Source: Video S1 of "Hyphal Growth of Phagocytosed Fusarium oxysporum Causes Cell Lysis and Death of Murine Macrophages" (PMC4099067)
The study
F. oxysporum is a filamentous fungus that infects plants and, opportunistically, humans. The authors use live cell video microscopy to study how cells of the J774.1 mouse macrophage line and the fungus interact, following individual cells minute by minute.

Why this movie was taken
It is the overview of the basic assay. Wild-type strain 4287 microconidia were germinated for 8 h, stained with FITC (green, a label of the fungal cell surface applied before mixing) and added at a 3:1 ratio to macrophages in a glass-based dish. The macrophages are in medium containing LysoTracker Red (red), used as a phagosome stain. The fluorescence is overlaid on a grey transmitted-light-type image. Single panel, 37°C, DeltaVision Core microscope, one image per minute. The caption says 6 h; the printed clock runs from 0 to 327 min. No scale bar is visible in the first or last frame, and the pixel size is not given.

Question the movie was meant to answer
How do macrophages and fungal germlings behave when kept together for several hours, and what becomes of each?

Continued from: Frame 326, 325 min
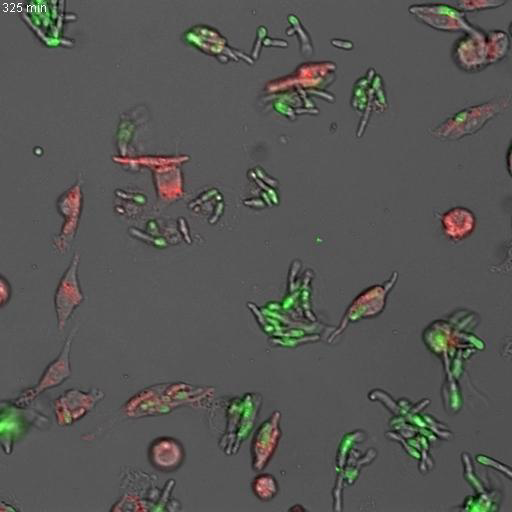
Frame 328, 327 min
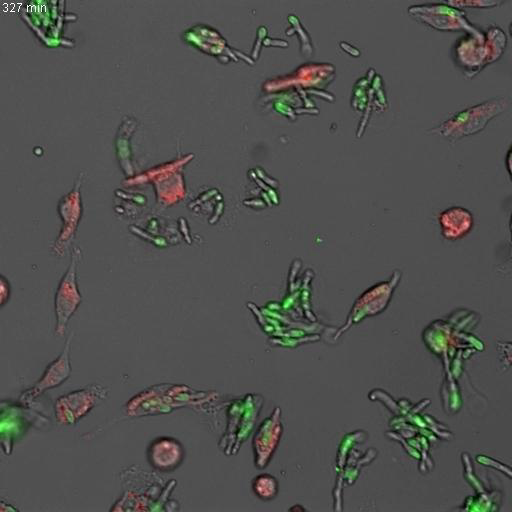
The macrophage that recaptured the long rod is still working on it, and its prize is only partly enclosed. Between 325 and 327 min it swivels the LysoTracker-lined rod, and the FITC-bright fungal segment at the rod's end swings with it. The two are therefore mechanically linked, perhaps as one branched or bent hypha. If so, one part lies in an acidic compartment while the rest is outside. An open phagosome should leak protons, as those around *C. albicans* hyphae do (PMC5897098), so the membrane probably grips the hypha tightly where it enters, or the bright segment is a separate, attached fungus.

In the elongated central-right macrophage, FITC persists and pale extensions, probably hyphae, stand out from both poles, while the cell keeps some LysoTracker and its outline. This supports a real phagosome failure, with the fungus outgrowing a host it has not yet killed. No new collapse or capture is clear.

The movie thus ends in a mixed outcome: some macrophages remain intact, and others have collapsed around fungi that bear unlabelled growth. Early capture and acidification did not reliably contain the fungus.

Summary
J774.1 macrophages crawl to *F. oxysporum* germlings or haul them in by retracting processes, then enclose them in phagosomes. FITC on the fungal wall usually fades within minutes and LysoTracker rims later surround the fungi, fitting acid quenching in sealed, lysosome-fed phagosomes (15-30 min). The largest germling group took until about 88 min. By about 100 min most germlings within reach had been taken up, including some already growing. Containment then failed phagosome by phagosome. FITC returned from about 125-135 min, and within 1-2 min in one macrophage (145-147 min), without a visible new capture, while the same cell still quenched new catches (160-176 min). Unlabelled rods grew out of several hosts that still held LysoTracker (from 174 min). Hosts collapsed from about 183 min, with LysoTracker lost and often a membrane balloon (183-190, 198, 214-220, 258 min). Collapses multiplied from 230 min, while other macrophages still captured, acidified (275-280 min), divided and took up fungus from dying or living neighbours. At 327 min intact macrophages stand beside branching hyphae. Fungal growth probably damages phagosome and host, but I saw no piercing.

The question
The movie answers this partly. It clearly shows that macrophages seek, engulf and acidify germlings (0-96 min), and that many hosts later collapse around fungi that survived and kept growing (183-327 min). FITC-bright rods with unlabelled extensions, some emerging from hosts not yet collapsed, are the best evidence of survival and growth inside. Other macrophages remain intact, some with fungi inside, so neither side wins completely. A second field of the same assay (Video S2) repeats the sequence: uptake, FITC return, lysis and re-engulfment by neighbours. The movie does not show how membranes break, whether any fungi are killed, or whether uptake slows growth; growth was never compared inside and outside. There is no fungus-free control for macrophage death.

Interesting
1. FITC acts as an unplanned pH reporter, and its return precedes collapse: about 135 versus 183 min in the right macrophage, 147 versus 214 in the square one, 184 versus 230 in the upper-centre one. Growth may come earlier still. The upper-left host roughly doubled in length before its FITC returned at about 262 min, and rods projected from the bottom-right host by 176 min, before FITC returned at 209 (that rod had been only partly engulfed). In *C. albicans*, hyphae likewise start in acidic phagosomes and their expansion causes rupture and alkalinisation (PMC6134096). I am fairly confident of the order, less of the cause. Ratiometric pH dye, galectin-3 reporters, bafilomycin and growth-arrested germlings would separate rupture, pump failure and growth.

2. Macrophages divide during infection, some with fungi inside, but not always to completion. One fed cell divided cleanly (115 min; Video S3), one cleaved with a FITC-bright fungus on one side (128 min), and one cleaved at about 128 min and re-merged by 188 (Video S4, where a hypha spans both halves). In *C. albicans* infection 36% of mitoses failed, against 1% without fungus (PMC3430961). Stiff hyphae probably obstruct cytokinesis. Three-dimensional imaging and scoring failure against hyphal length would test this.

3. Fungus passes between macrophages. One macrophage takes a rod from its dying neighbour and lines it with LysoTracker (291-327 min). Another grasps a rod projecting from a living macrophage and pulls the fungus out, and the donor survives (293-318 min). Such extraction could spare a host, or spread the fungus to the next one. The transfer is clear; whether the new phagosomes seal, and how long donor and recipient survive, is not. A membrane label, an impermeant outside stain and longer tracking would show this.

